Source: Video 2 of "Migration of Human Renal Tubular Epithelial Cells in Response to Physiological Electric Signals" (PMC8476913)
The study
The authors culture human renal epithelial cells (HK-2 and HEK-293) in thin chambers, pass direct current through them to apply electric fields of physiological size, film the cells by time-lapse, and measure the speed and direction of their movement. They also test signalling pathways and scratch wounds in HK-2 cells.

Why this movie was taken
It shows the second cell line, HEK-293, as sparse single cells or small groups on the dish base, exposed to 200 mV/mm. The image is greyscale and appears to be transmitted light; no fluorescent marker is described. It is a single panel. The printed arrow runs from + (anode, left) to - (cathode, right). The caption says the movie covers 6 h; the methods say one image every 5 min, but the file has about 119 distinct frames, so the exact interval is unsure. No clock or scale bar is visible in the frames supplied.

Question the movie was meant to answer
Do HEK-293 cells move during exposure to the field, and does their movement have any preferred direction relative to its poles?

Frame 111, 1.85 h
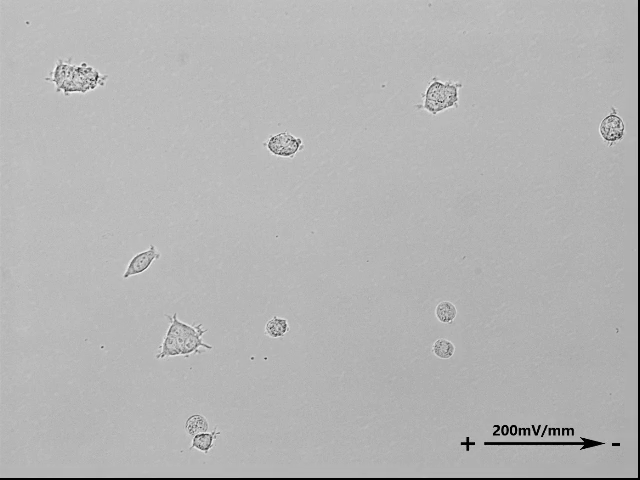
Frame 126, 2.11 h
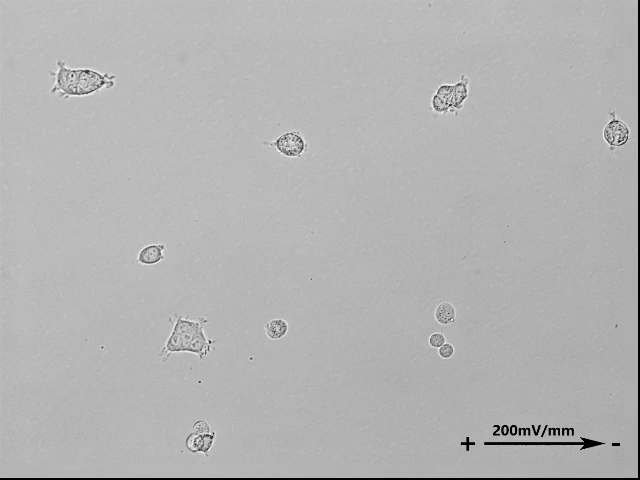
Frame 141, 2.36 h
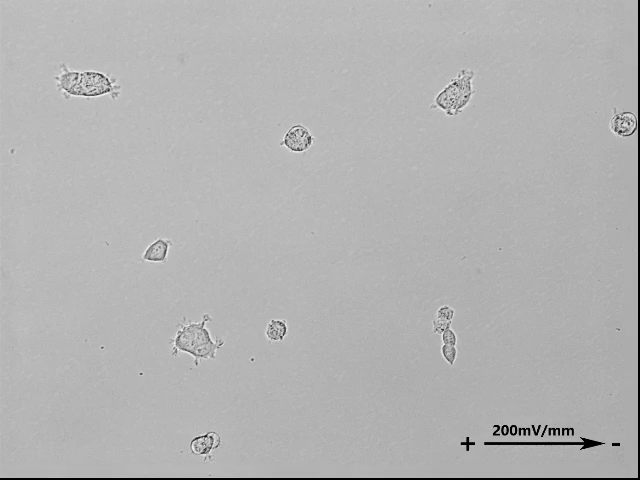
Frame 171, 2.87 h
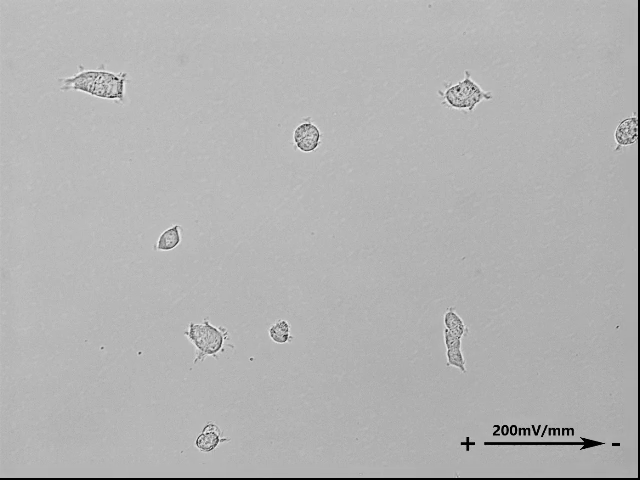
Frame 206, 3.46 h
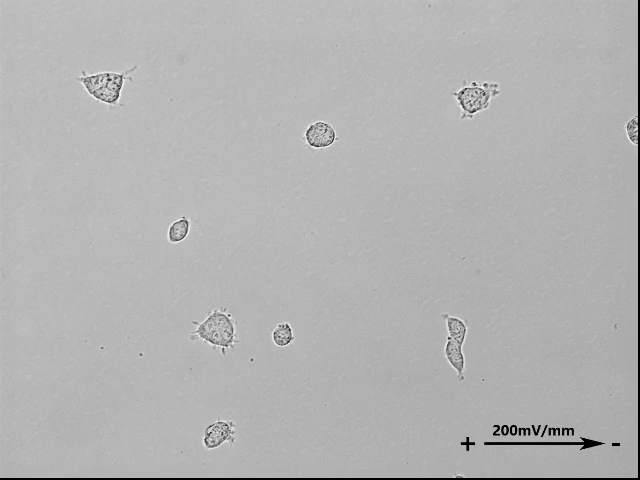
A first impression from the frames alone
A single cell seems to tack: it holds an oblique heading for hours, swings to the other side of the field axis, then returns. Seen: from about 1.7 to 4.8 h the cell's long axis and tip stay oblique to the field and its path runs roughly 30-35 degrees off the cathode direction. Around 4.82-4.89 h its front forks and the field-directed branch survives. It then drifts to the opposite side of the field axis until about 5.65 h, before its cross-field point withdraws and it resumes with a cathode-facing process. My notes describe the fork and detour separately; together they form one pattern. Inference: the field may supply a weak left-right bias added to a persistent internal front, so heading is corrected only when a protrusion forks or is lost. This predicts intermittent corrections rather than continuous steering. One cell gives only one or two corrections, so chance turning is a real alternative.

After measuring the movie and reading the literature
One kidney cell's wandering path toward the cathode
One cell crept toward the negative electrode on a slanted path for about three hours, veered to the other side and briefly came back, but its turns matched ordinary biased wandering and its forked fronts did not consistently resolve toward the field.

Electrotaxis is usually drawn as one arrow per cell. The first reader noticed that one HEK-293 cell, number 4 in Supplementary Figure 3, took an indirect route: oblique, across the field axis, then back. From this came the idea that an internal front persists and the field can correct it only when a protrusion forks or is lost.

What is untested comes first. This is one cell, without a no-field movie, field rotation or actin marker, so whether the field selects protrusions cannot be decided here.

The route is real. The movie holds 72 images about 5 min apart, and stage drift is far too small to explain it. Between 1.69 and 4.97 h the cell moved 86 px toward the cathode and 56 px sideways, 33 degrees off axis, its long axis tilted the same way. It then ran at -49 degrees until 5.65 h and turned back for the last 20 min. The fork at 4.80 h and survival of its cathode-side tip are clear. The oblique run was interrupted briefly at 3.7-4.0 h, when the cell rounded.

The interpretation is not supported. The front was double at least five times. One event resolved toward the field, one clearly away from it, starting the oblique run, and three were unclear. The next large turn, led by a new downward tip, took the cell away from the field. Fork resolution at 4.8 h also coincided with shortening of the cell; larger steps generally did (Spearman -0.47, partly geometric), so the two causes cannot be separated.

Turns did point back to the field, but no more often than when each cell's own steps are shuffled: 0.84 against 0.84 +- 0.06 in five tracks, and 0.73 against 0.78 +- 0.05 in the HK-2 movie. The test catches only about half to four fifths of simulated tacking, so this is a moderate negative. Against my reading, this cell's lateral run is long for short memory: p 0.011-0.028 alone, 0.055 as the most extreme of five tracks. Longer memory, without any fork rule, remains possible.

The paper reports cathodal directedness, draws this cell as one arrow and plots meandering HK-2 tracks. The nearest precedent is Dictyostelium chemotaxis, where persistent splitting amplifies a small bias and the better-oriented of two pseudopods is usually kept. Polarity memory in electrotaxis and field-biased persistent motion are also described.

Verdict: a correctly described path, best read as a biased, persistent random walk. What is left as new is one long oblique run in one HEK-293 cell.

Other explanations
1. Persistent front corrected only at forks, the field choosing the branch (reader's idea). For: oblique axis for about 3 h; 1 of 5 two-tipped fronts resolved toward the cathode. Against: 1 of 5 resolved clearly away and started the oblique run (f76-91); 3 of 5 unclear; a new downward tip then took the cell to -49 deg, away from the field; no turn-error excess. About 10%.
2. Long front memory with a weak field bias but no fork rule. For: oblique axis; p 0.011-0.028 uncorrected, 0.055 corrected. Against: 0 of 4 other tracks has p below 0.05 (0.056-0.59). About 30%; overlaps the best explanation.
3. Continuous steering. Smooth turning is not seen in this cell (15-min headings scatter from +62 to -50 deg after 1.26 h); a weak continuous bias is not excluded.
4. Stage drift or tilted field. Drift excluded by specks; tilt unlikely, since mean cross-field steps differ in sign (c1 +0.32, c2 -0.11, c3 +0.26, joined 7/8 +0.21, target -0.66 px, y down).
5. Local guidance by substrate or neighbours. Not tested; no contact visible along the run.

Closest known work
Nearest: PMC2729408 (opened by passages), Dictyostelium in shallow cAMP gradients: a small orientation bias amplified by persistent pseudopod splitting; when two pseudopods coexist the better oriented is usually kept (retracted 84 deg, maintained 37 deg, n=50); off-track cells return mainly by other routes, selective retraction being relatively rare. Same idea as the reader's; differs in cue and cell. Left as new: only that one HEK-293 cell shows a long oblique run in a field.
PMC12088397 (opened by passages): model in which split pseudopods compete until one wins; chemotaxis.
PMC7500600 (opened by passages): Dictyostelium electrotaxis, 'electrical persistence'; polarised cells U-turn, less polarised cells form a new front on field reversal.
PMC8942472 (opened by passages): fields bias cortical waves and protrusions, with polarity set over 5-10 min.
PMC12044391 (opened by passages): corneal epithelial cells; summarises single-cell electrotaxis as polarity bias on stochastic, persistent motion; closest statistical description.
PMC4749172: abstract opening only, carcinosarcoma electrotaxis by lamellipodia or blebs.

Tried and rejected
Stage drift (six specks): too small. Hidden extra time points: none, frames repeat in fives. Turn-versus-error against shuffled steps: no excess in the target, in five tracks, or in Video 1; positive control 47-80% for runs of 25-150 min, 12% with no memory. Long lateral run against AR(1): 1 of 5 tracks below 0.05, family-wise 0.055. My first reading that most forks went against the field was too strong: measured tips and a second look leave 1 for, 1 against, 3 unclear. Automatic tip detection misses short double tips, so it cannot replace the eye tally. Cell 5 lost after 9 images; cell 6 hardly moved; neither used. Cells 7/8 used as a joined group (63 points). Some Video 1 segments may come from the same cell. Cell 2 viewed: small spikes all round, no comparable fork; forks in other cells were not tallied.

